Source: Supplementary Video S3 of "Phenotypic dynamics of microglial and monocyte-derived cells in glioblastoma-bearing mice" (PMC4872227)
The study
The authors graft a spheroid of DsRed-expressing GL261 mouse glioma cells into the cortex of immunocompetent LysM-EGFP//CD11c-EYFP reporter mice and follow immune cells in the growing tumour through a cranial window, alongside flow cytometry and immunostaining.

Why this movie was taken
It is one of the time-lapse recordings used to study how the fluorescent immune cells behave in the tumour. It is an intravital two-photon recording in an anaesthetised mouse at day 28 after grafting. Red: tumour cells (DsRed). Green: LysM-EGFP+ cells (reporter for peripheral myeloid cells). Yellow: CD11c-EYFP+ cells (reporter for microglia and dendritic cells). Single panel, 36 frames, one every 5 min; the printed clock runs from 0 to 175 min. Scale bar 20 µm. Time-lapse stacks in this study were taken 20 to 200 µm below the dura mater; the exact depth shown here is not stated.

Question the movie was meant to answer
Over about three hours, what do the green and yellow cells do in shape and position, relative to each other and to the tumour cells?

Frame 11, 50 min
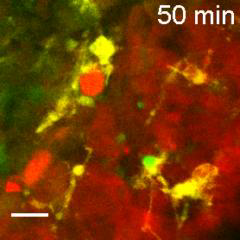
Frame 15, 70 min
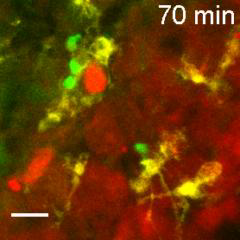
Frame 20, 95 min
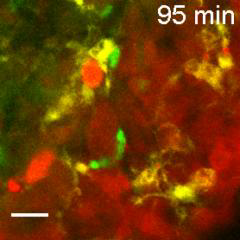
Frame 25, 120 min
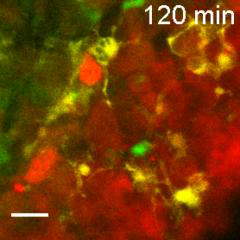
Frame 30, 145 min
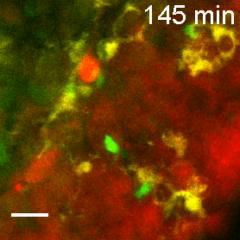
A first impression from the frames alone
One EYFP cell passes from solid to foam-like, then to a thin-walled shell with EYFP gathered on one side. Seen: the body is solid until about 50 min, has two clear hollows at 60-65 min and many small round hollows at 120-130 min. From 145 min a thin-walled hollow part lies beside a compact EYFP mass, and by 165-175 min the shell is faint. The nearby tumour cell stays bright, and no bright DsRed fills the hollows. The ordered sequence suggests vacuoles that multiply and then coalesce. Established: macropinocytosis and fusing phagosomes can make microglia or macrophages foamy, and excessive vacuolation can precede death. Inference: the cell could be a bulk-fluid sampler, could be processing unlabelled debris, or could be failing. Calling it simply a remodelling cell may miss a one-way change.

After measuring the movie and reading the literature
Round hollows appear inside one tumour-associated immune cell
In one yellow immune cell followed for three hours in a mouse brain tumour, a few 2-3 micrometre dark hollows appear and the cell later dims, but an ordered series of multiplying and merging hollows is not shown, and focus or brightness changes explain part of the look.

A yellow CD11c-EYFP cell sits against a bright red glioma cell. The first reader saw it go from solid, to two hollows, to foam, to a thin shell with EYFP on one side, and proposed vacuoles that multiply and merge. The tests that would settle this (a z-stack, a membrane or fluid label, a death dye) cannot be run on the movie, and the measurements that could be made went against the ordered series.

What holds, in 1 of 1 cell followed: from about 60 to 135 min there are round dark spots of 1.7-2.75 µm in the soma, in both colour channels and over successive frames. Re-brightening those frames to early saturation levels does not erase them. They hold no bright DsRed.

What does not hold: dimples are visible at 30-40 min and vanish at 45-50 min, when more of the cell saturates the display, so the solid start is not clean. By eye there are about two hollows, later three or four, a small rise in the first reader's favour; the detector gives two to five throughout frames 12-25, and no merging can be followed. The bright mass is on the right from about 55 min and is as wide at 105-120 as at 145-155 min: the left part dims rather than EYFP gathering. At 160 min the rounded body vanishes and at 165 min it is back, while other cells and the red background dip in the same frame. Two other EYFP cells dim over the movie, but the flank and top-right regions do not, so a shared loss of signal does not explain all of the fall.

My best reading, at about 0.55, is a phagocyte with a few vacuoles in a shifting plane. Vacuole identity, contents and cause are untested. Gaps between folded processes are the main rival, because neighbouring EYFP cells form rings around dim red bodies. Death is unlikely within most of the recording, since a long process is present at 105-135 min.

Hollow EYFP cells are present at time zero in Video S1 but not clear in Video S2; neither is long enough to test an order. The paper reports amoeboid change and red inclusions in 30% of EYFP cells; hollows without red are not in the passages, legends or figures I read. The nearest opened work is the microglial gastrosome; coalescing macropinosomes and reversible foamy macrophages are also known. I found no matching glioma sequence. With one cell and no volume, this is a new case of a known kind, of low interest.

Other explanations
1. Gaps between folded processes or around an unlabelled neighbour (0.2). For: EYFP cells here wrap other cells; large rings in the lower-right and top-right cells hold dim red like wrapped tumour cells. Against: here the hollows are small and round and stay within the soma outline over many frames. Not excluded without z.
2. Display clipping or focus as the whole explanation of a cell vacuolated from the start (0.12; very likely contributes). For: box saturation falls from 114-180 px in frames 1-4, 10 and 11 to at most 41 after frame 16 except frame 20 (69) (box includes passing LysM cells); dimples vanish when brightness rises at 10-11; loss and return at frame 33. Against: deep hollows survive re-clipping.
3. Degenerating cell (0.08). For: masked EYFP sum falls about threefold, more than in the flank or top-right regions, and the left part becomes a faint shell. Against: it carries a long process at frames 22-28, while hollows are plain; two other EYFP cells also dim; no fragmentation is seen. No death dye.
4. Late bright mass belongs to a second cell reaching in from the upper right (0.15, late phase only, overlaps the others). For: from frame 28 an orange-yellow process joins from the right and at frame 33 only it remains. Against: the mass peak is at x 107-110, y 46-50 from frame 22 to 36.
5. Bulk-fluid sampling: one mechanism within the best explanation, untested.

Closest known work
NEAREST OPENED: PMC13250125 (passages). States that zebrafish microglial phagosomes fuse with one electron-lucent, lipid-containing compartment, the gastrosome, which grows with cell death. Same: vacuoles in brain phagocytes. Differs: species and setting; fusion is not seen here. What is left as new is only a time course of unlabelled hollows in one CD11c-EYFP cell in a living mouse glioma.
PMC4872227 (source, opened): EYFP cells with red inclusions; here no bright red in the hollows.
PMC4329815 (opened, passages): macropinosomes enter glioblastoma cells between 13 and 80 min after a compound and coalesce, sometimes with methuosis. Similar timescale; drug-induced, tumour cells.
PMC7150967 (opened, passages): foamy macrophages in culture recover after amiodarone and not after staurosporine, so vacuolation alone does not mean a one-way state.
PMC9798303 (opened, passages) and PMC4746826 (opened; no match for vacuol, foam, engulf, phagocyt, vesic): GL261 microglia/macrophage morphology; no vacuole sequence found in what was read.
PMC11524473 and PMC7250868: search abstracts only, not opened; phagocytic microglia in zebrafish and in mouse spinal cord slices.

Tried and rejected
Enclosed-basin detector missed hollows plain to the eye at frames 13 and 19; its hole counts are not used, only saturation. Laplacian dark-blob count counted notches and scored high in solid frames; only its centroid is used. Ridge-checked minima find most visible hollows but also notches, and miss one of two at frame 13; used with caution. Lateral drift: 0.5 px or less except about 2 px at frames 34 and 36. Repeated frames: none, all consecutive differences are 7.6 or more. DsRed in hollows: not found, one R/G of 1.27. Fusion of two tracked hollows: looked for by eye, not found.

